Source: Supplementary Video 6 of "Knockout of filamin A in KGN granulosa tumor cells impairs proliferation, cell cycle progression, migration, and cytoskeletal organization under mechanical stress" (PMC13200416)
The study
The authors use CRISPR/Cas9 to delete filamin A (FLNA), an actin-crosslinking protein, in KGN cells, a human line from an adult-type ovarian granulosa cell tumor, and compare knockout clones with wildtype cells in growth, shape, movement and response to flow.

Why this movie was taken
It belongs to the random movement experiments, with cells seeded sparsely in a dish with no insert and no scratch. It most likely shows knockout clone KO 33; sister movies show wildtype cells and clone KO 32, and no label in the frames names the cell line, so the genotype is not certain. Single panel, transmitted-light greyscale (phase contrast), no fluorescent marker. Cells are in medium with 10% serum at 37 °C and 5% CO2. One frame every 20 min for about 48 h; printed clock (h:min) runs from 00:00 to 47:40. Scale bar 100 µm.

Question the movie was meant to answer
How do individual cells move, and what shape do they take, when they migrate freely without a wound or other directional cue?

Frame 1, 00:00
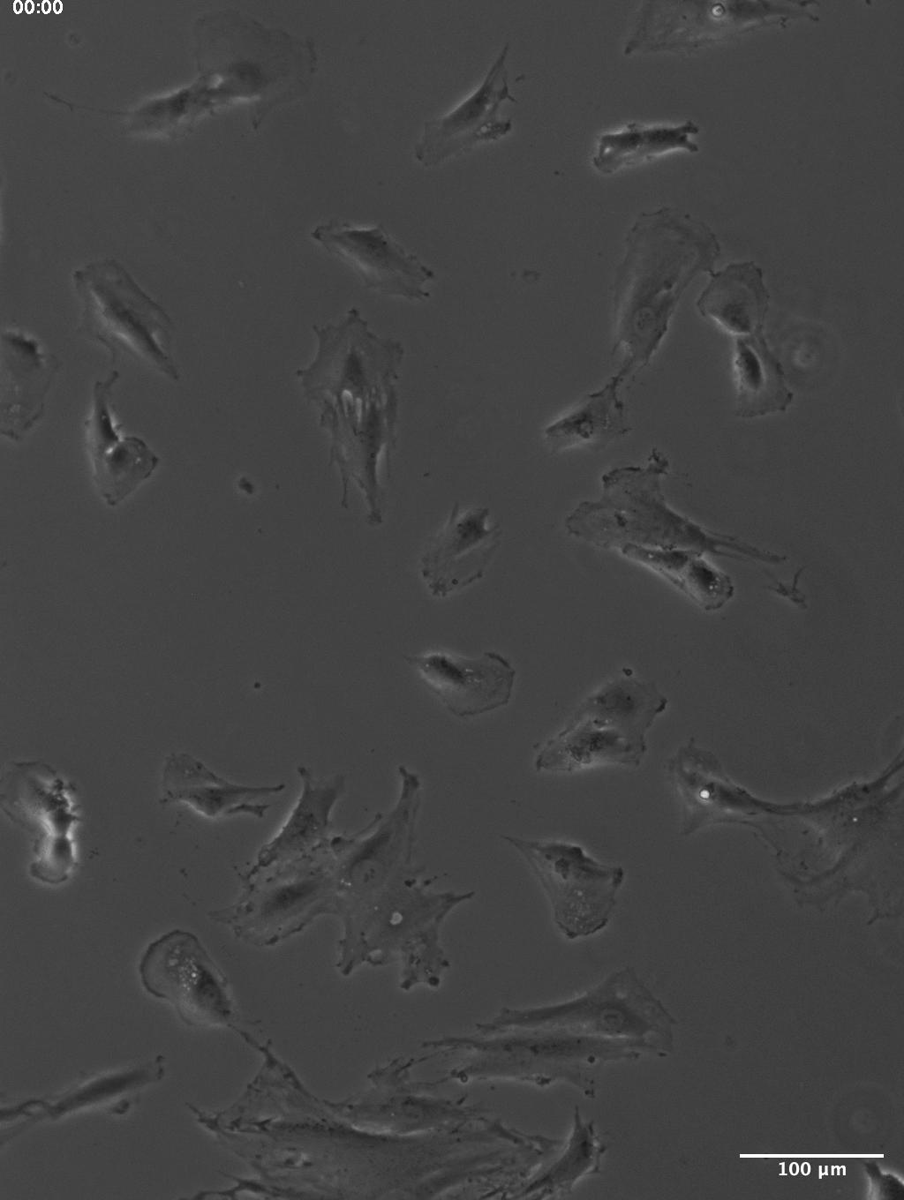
These are KGN cells, a human granulosa tumor line, crawling on a dish with open substrate around them and no wound to set a direction. Each cell normally moves by polymerizing actin into a thin lamella at the front, gripping the dish through integrin adhesions, and using myosin to pull the body and tail forward. Filamin A crosslinks actin into elastic networks and links them to integrins and the membrane; in other cells its loss can cause blebbing or alter spreading and polarity. This is probably a filamin A knockout clone, but the frame cannot confirm that. The experiment asks how such cells hold their shape and choose direction unaided.

At the start the cells are already attached and well spread, mostly singly or in small touching groups. Several look polarized, with a broad, thin lamella opposite a tapered tail, and one near the top trails a long, fine process, probably a tail still adhering behind it. Others are multipolar, with concave edges between pointed, dark-tipped corners, as expected where contractile edges are strung between adhesions. Cell area varies widely, from compact spindles to very large sheets. No cell shows obvious widespread blebbing. Near the left edge a bright, constricted pair is thicker and less spread, possibly daughters finishing division. Speed and persistence cannot yet be judged.

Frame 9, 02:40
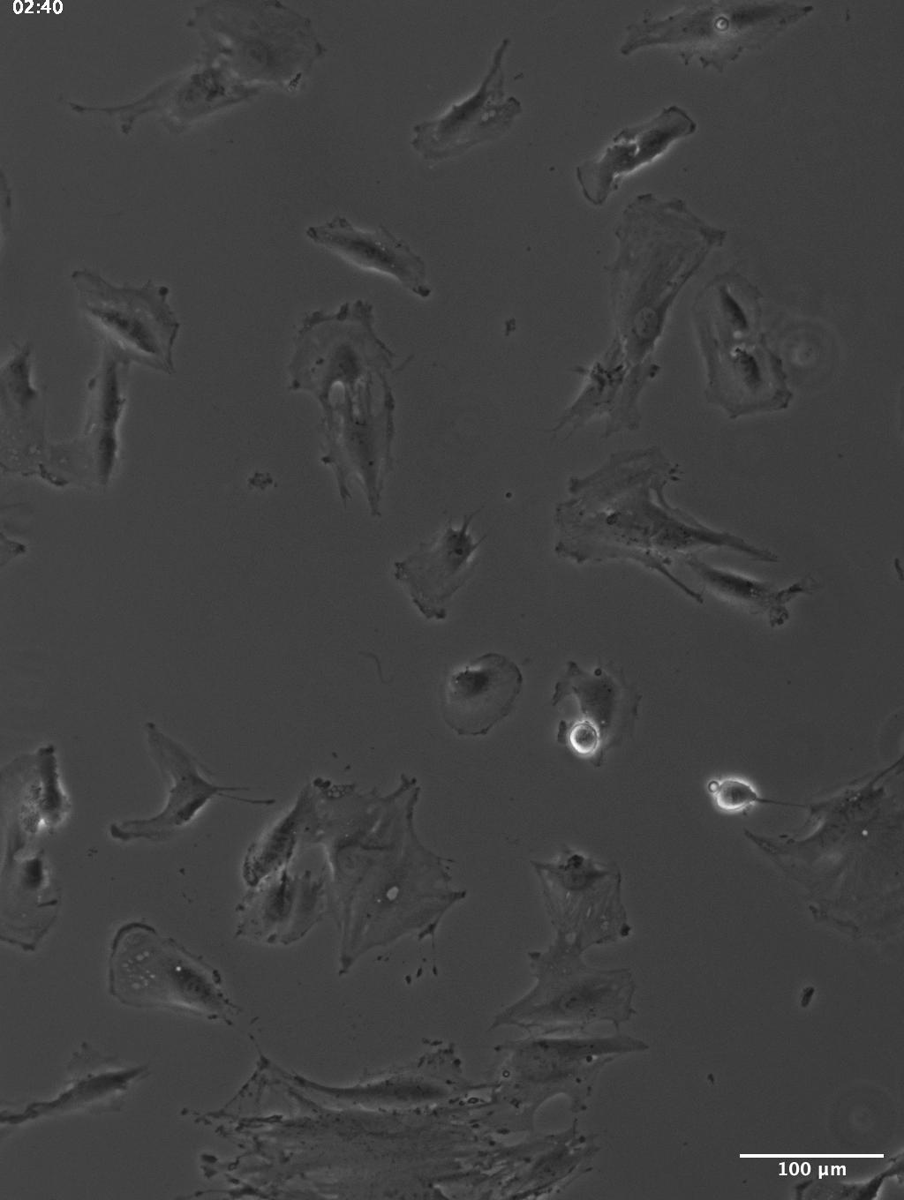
The cells are remodelling their outlines faster than they travel: most bodies shift less than about one cell length in 2 h 40 min, while their protrusions form, split and retract. The wedge-shaped cell at lower left has split its front into two diverging arms opposite a thin tail, as if rival actin-driven fronts were pulling it apart. The small cell near the centre lost its taper and spread into a disc with lamella around most of its rim, so its front-rear polarity weakened. Neither shows sustained directional crawling yet.

Two cells, one from the central pair and one beside the large sheet at right, contract and become bright spheres, mostly in the last 40 min; the second keeps a thin tether to its neighbour. This is probably mitotic rounding, in which focal adhesions are dismantled and the cortex tightens, but detachment or death is not excluded. The bright left-edge pair has flattened and spread, which supports the earlier guess of newly divided daughters.

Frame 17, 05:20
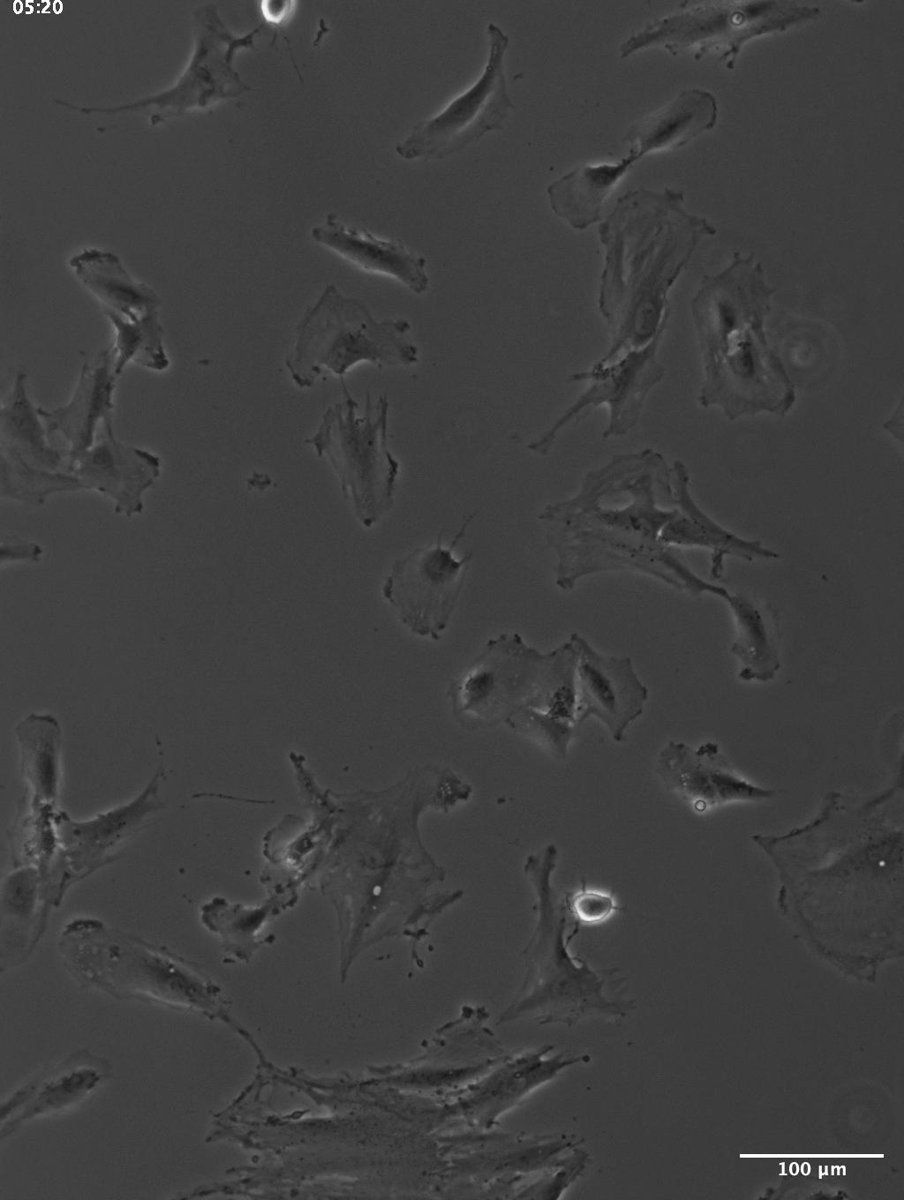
The population is cycling between gripping and letting go. The central rounded cell is confirmed as mitotic: it cleaves into two spheres within 20 min of the last frame, and the daughters respread within about 2 h and touch the disc-shaped neighbour. A cell at upper left divides similarly, as does one on the left flank of the large lower sheet: it rounds by 03:20, is two bodies by 04:00 and stretches a thin bridge by 04:40. The tethered sphere by the large right-hand sheet becomes two-lobed at 03:00 and then respreads without separating, so it was probably finishing division rather than recoiling. The square cell in the lower half and one at the top edge have now rounded up, with thin fibres beside them; they are probably entering mitosis.

Elsewhere, traction pulls joined cells apart: the elongated pair in the upper middle thins to a strand and separates. The forked cell resolves its competing arms, moves toward the left-edge group and leaves a strip of tail on the dish, suggesting that rear adhesions outlasted the membrane. Whether filamin loss contributes cannot be judged without wildtype cells.

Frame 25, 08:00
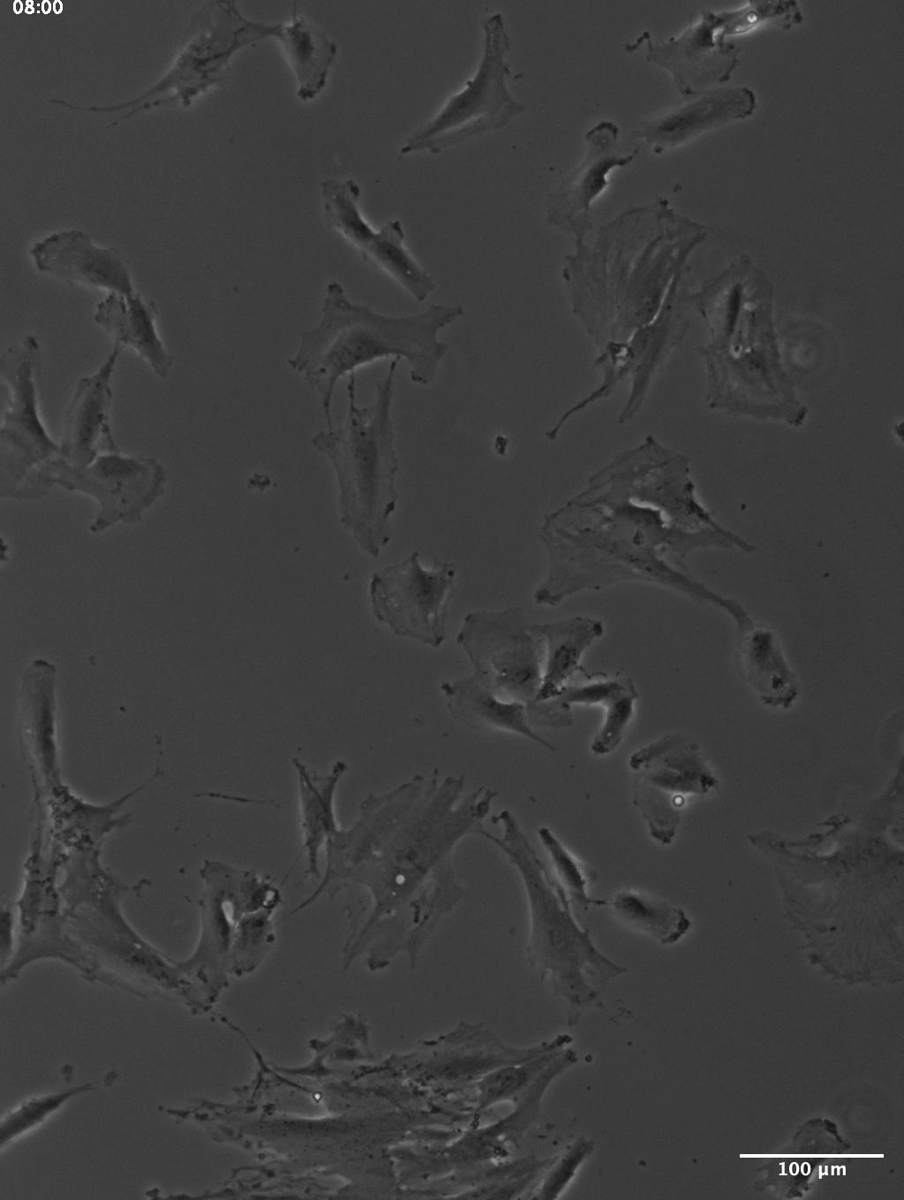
Cell division dominates this interval, and each division briefly interrupts migration. The rounded square cell in the lower half cleaves within 20 min, confirming that its rounding was mitotic. A spindle in the upper middle, a cell in the central cluster and the elongated cell near the top right also round and split into two, the first two going from spread to paired spheres within about 40 min. The top-right cell leaves long fibres on both sides, probably adhesions that hold its footprint and guide respreading. The cell once tethered to the large right-hand sheet shows two dark nuclear regions by 06:40, which supports an earlier division.

Daughters flatten within 20 to 40 min of cleavage and pull outward. The lower pair stretches its connecting bridge, then one daughter moves off with a broad front leading away from its sister. The upper-middle pair still touches end to end. Beside the lower pair, a tall cell reaches the large lower sheet's corner with a thin arm, then releases and narrows its broad base, so contact seems to reorganize its polarity. If this is a knockout, these cells can still round and cleave without filamin A.

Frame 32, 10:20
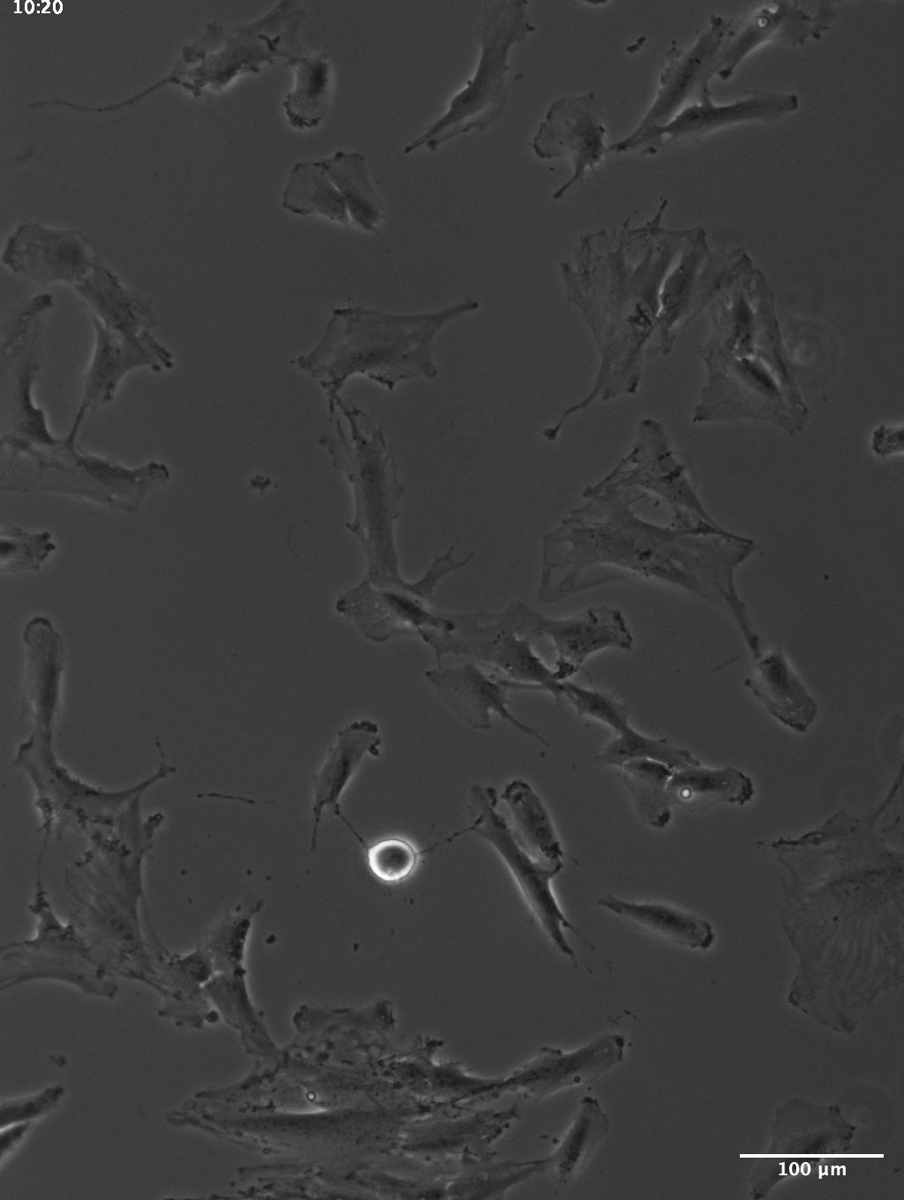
The large sheet-like cell in the lower half has pulled in nearly all its spread area and is probably entering mitosis. Its margin recedes gradually until 09:40, with an oval nucleus still outlined, then the cell collapses into a near-sphere within 20 min. That slow-then-abrupt course suggests adhesions loosening before a rapid release as cortical tension rises. Thin tethers still join it to both neighbours, so those attachments outlast most of its grip on the dish. It has not cleaved, so the mitotic reading remains provisional. In the bottom group, another cell brightens at 09:20, appears as two bodies by 09:40 and respreads, probably a further division.

Between divisions, contacts are rearranged. The long cell above the central cluster extends its lower end to a small flat cell, which joins that cluster. The cell once tethered to the large right-hand sheet now resolves into two, with a bright seam between them by 09:20, and the cluster reaches this pair to make a loose chain. The lower daughters have lost their bridge: one advances some 40 µm alongside the neighbouring spindle, while its sister elongates with little displacement. The upper-middle daughters shift from end-to-end to side-by-side rather than dispersing.

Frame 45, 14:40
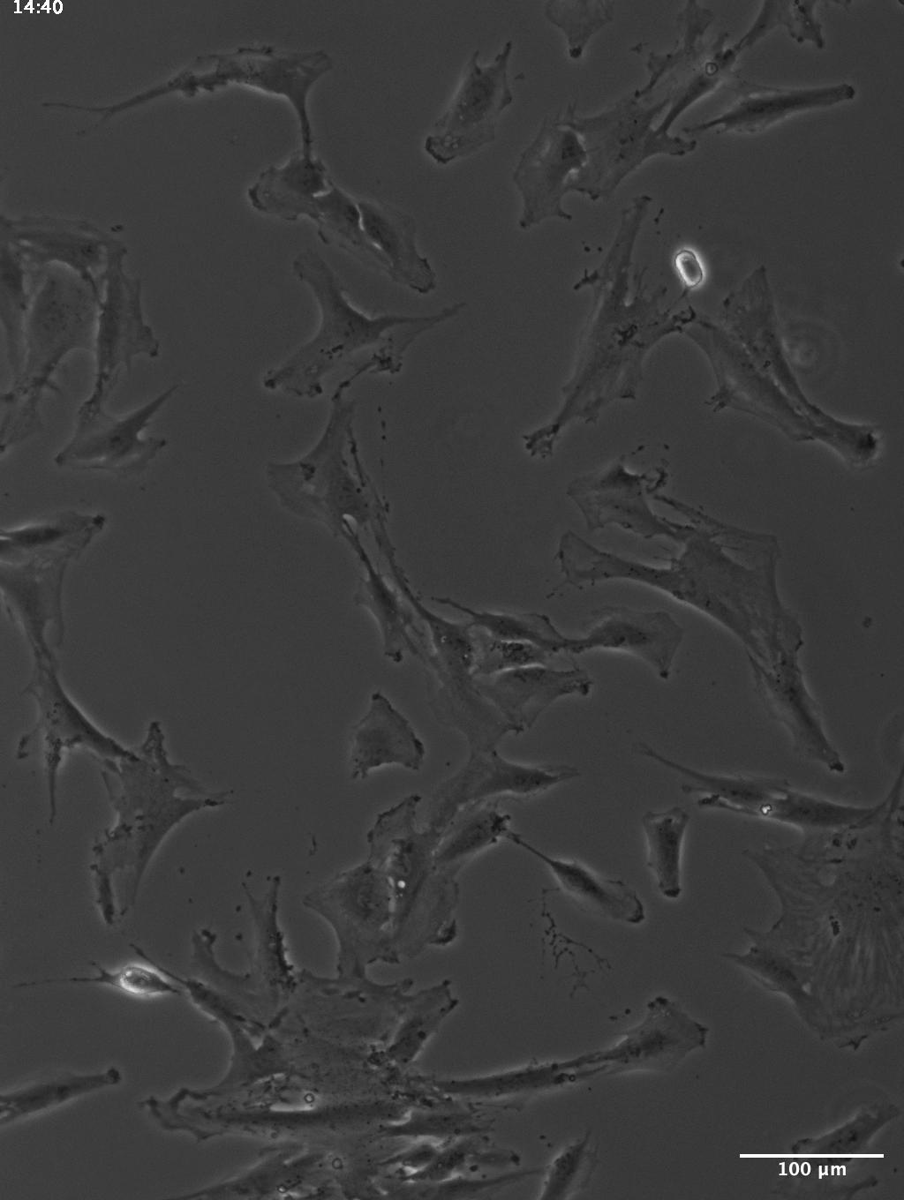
The large sheet cell's rounding was mitotic, as suspected: within 40 min it has become two daughters already spread broadly. They then keep enlarging but stay joined along a straight seam, spreading until they meet the bottom group and the cells to their right, so dividing has not launched them into migration. The spindle beside them contracts to a bright two-lobed body by 11:00, probably dividing, since three cells occupy the former pair's place later. It leaves a branched residue that persists to 14:40, suggesting that its adhesions held torn membrane on the dish. At the left end of the central cluster a small flat cell rounds by 11:00 and is two bodies by 11:40; its daughters draw out into the cells on either side. One at the bottom edge also rounds at 11:40 and flattens within an hour, its cleavage unresolved.

Elsewhere cells crawl mainly by trading contacts. The small cell beneath the long-tailed one joins the upper-middle daughters, while the long-tailed cell stretches a narrow arm to this chain. The pair left of the big striated sheet separates, one partner elongating to reach that sheet. In the last 40 min a cell in the upper-right group becomes a bright oval and one at lower left thickens between long processes; both may be entering mitosis, but contraction alone is possible.

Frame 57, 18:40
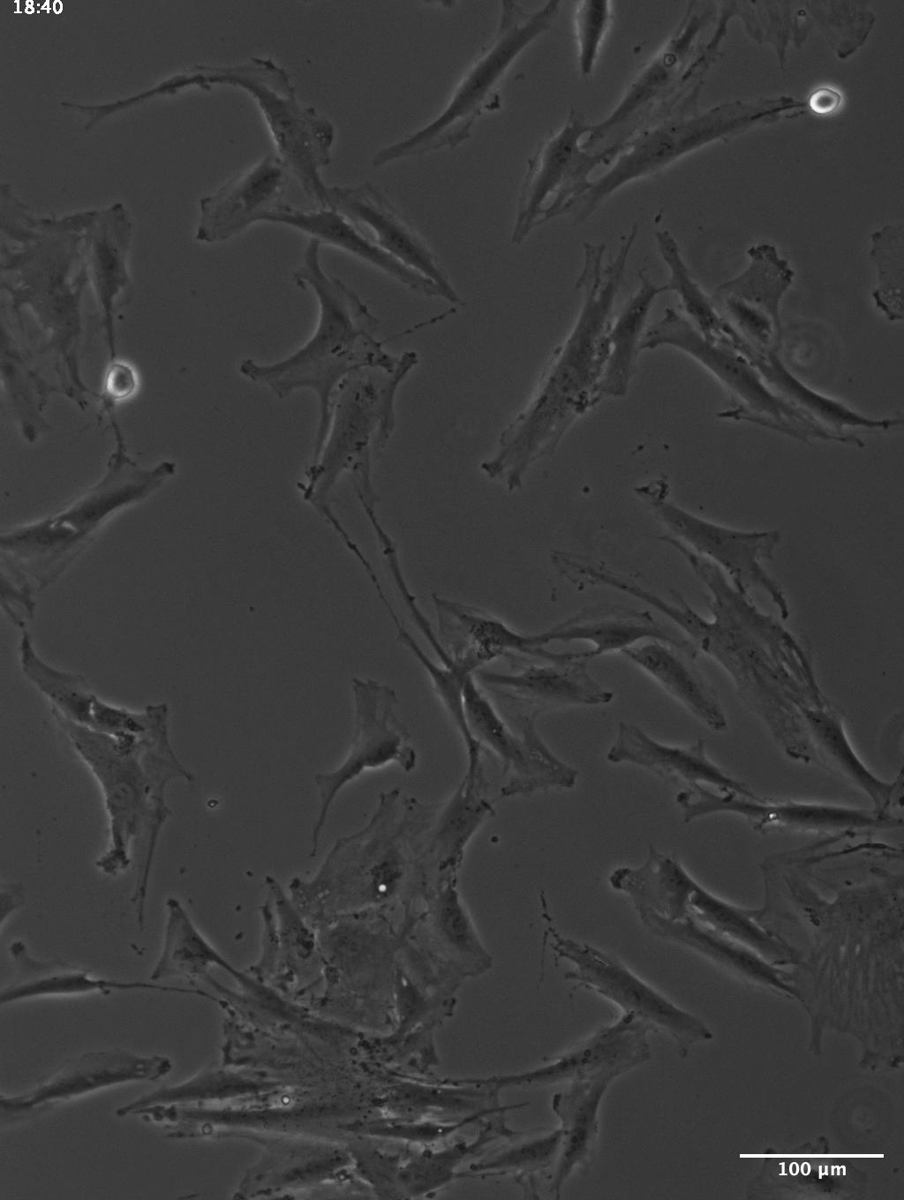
Both cells flagged at 14:40 were entering mitosis. The upper-right oval splits within 40 min. The lower-left cell divides without losing its long processes; its likely daughters then separate, one on each side of a thin strand that persists to 18:40. A cell in the lower-left group rounds by 16:40, shows two bodies by 17:20 and respreads by 18:40. New spheres beneath the upper-left group and at top right are probably mitotic, but have not yet cleaved.

Between divisions, cells change shape more than position. The small central cell grows a tail some 60 µm long while its broad opposite edge barely advances, so this is an actively extended process, not a trailing remnant. Above the central cluster, cells pull apart until two strands over 100 µm long span the gap, as adhesions outlast the retreating bodies. A cell from the bottom group's right end reaches the branched residue and aligns with it, perhaps using the leftover membrane or matrix as a foothold.

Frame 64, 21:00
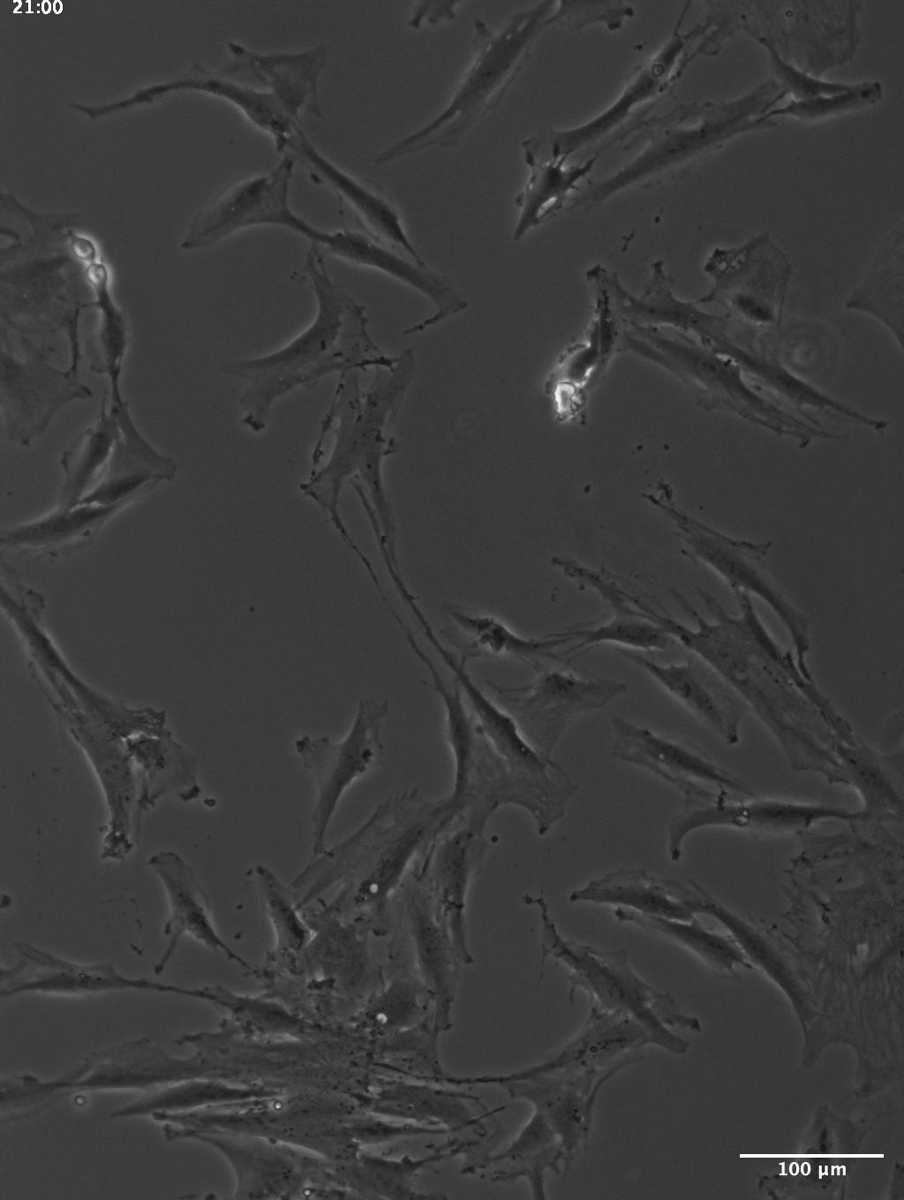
Division continues, with only a brief pause in adhesion. Both spheres flagged at 18:40 were mitotic: each shows two bodies by 19:00, and the left one is already flattening at 19:20. Its daughters respread along the thread to the cell below, so the retained tether probably gave them a ready foothold. Higher in that left group another cell rounds by 20:40 and is two bodies by 21:00.

In the upper centre, a long cell stays extended until 20:20, then within 20 min retracts its lower end and becomes a bright mass on a narrow neck. By 21:00 it is irregular rather than cleanly cleaved, so mitosis, abrupt contraction or early death all remain possible.

Elsewhere traction thins contacts more than it moves cells. The upper-middle chain opens a gap bridged by a narrow process, while the long strands above the central cluster survive another 2 h. Below them, that cluster's cell spreads a broad front away from the strands, keeping them probably under tension.

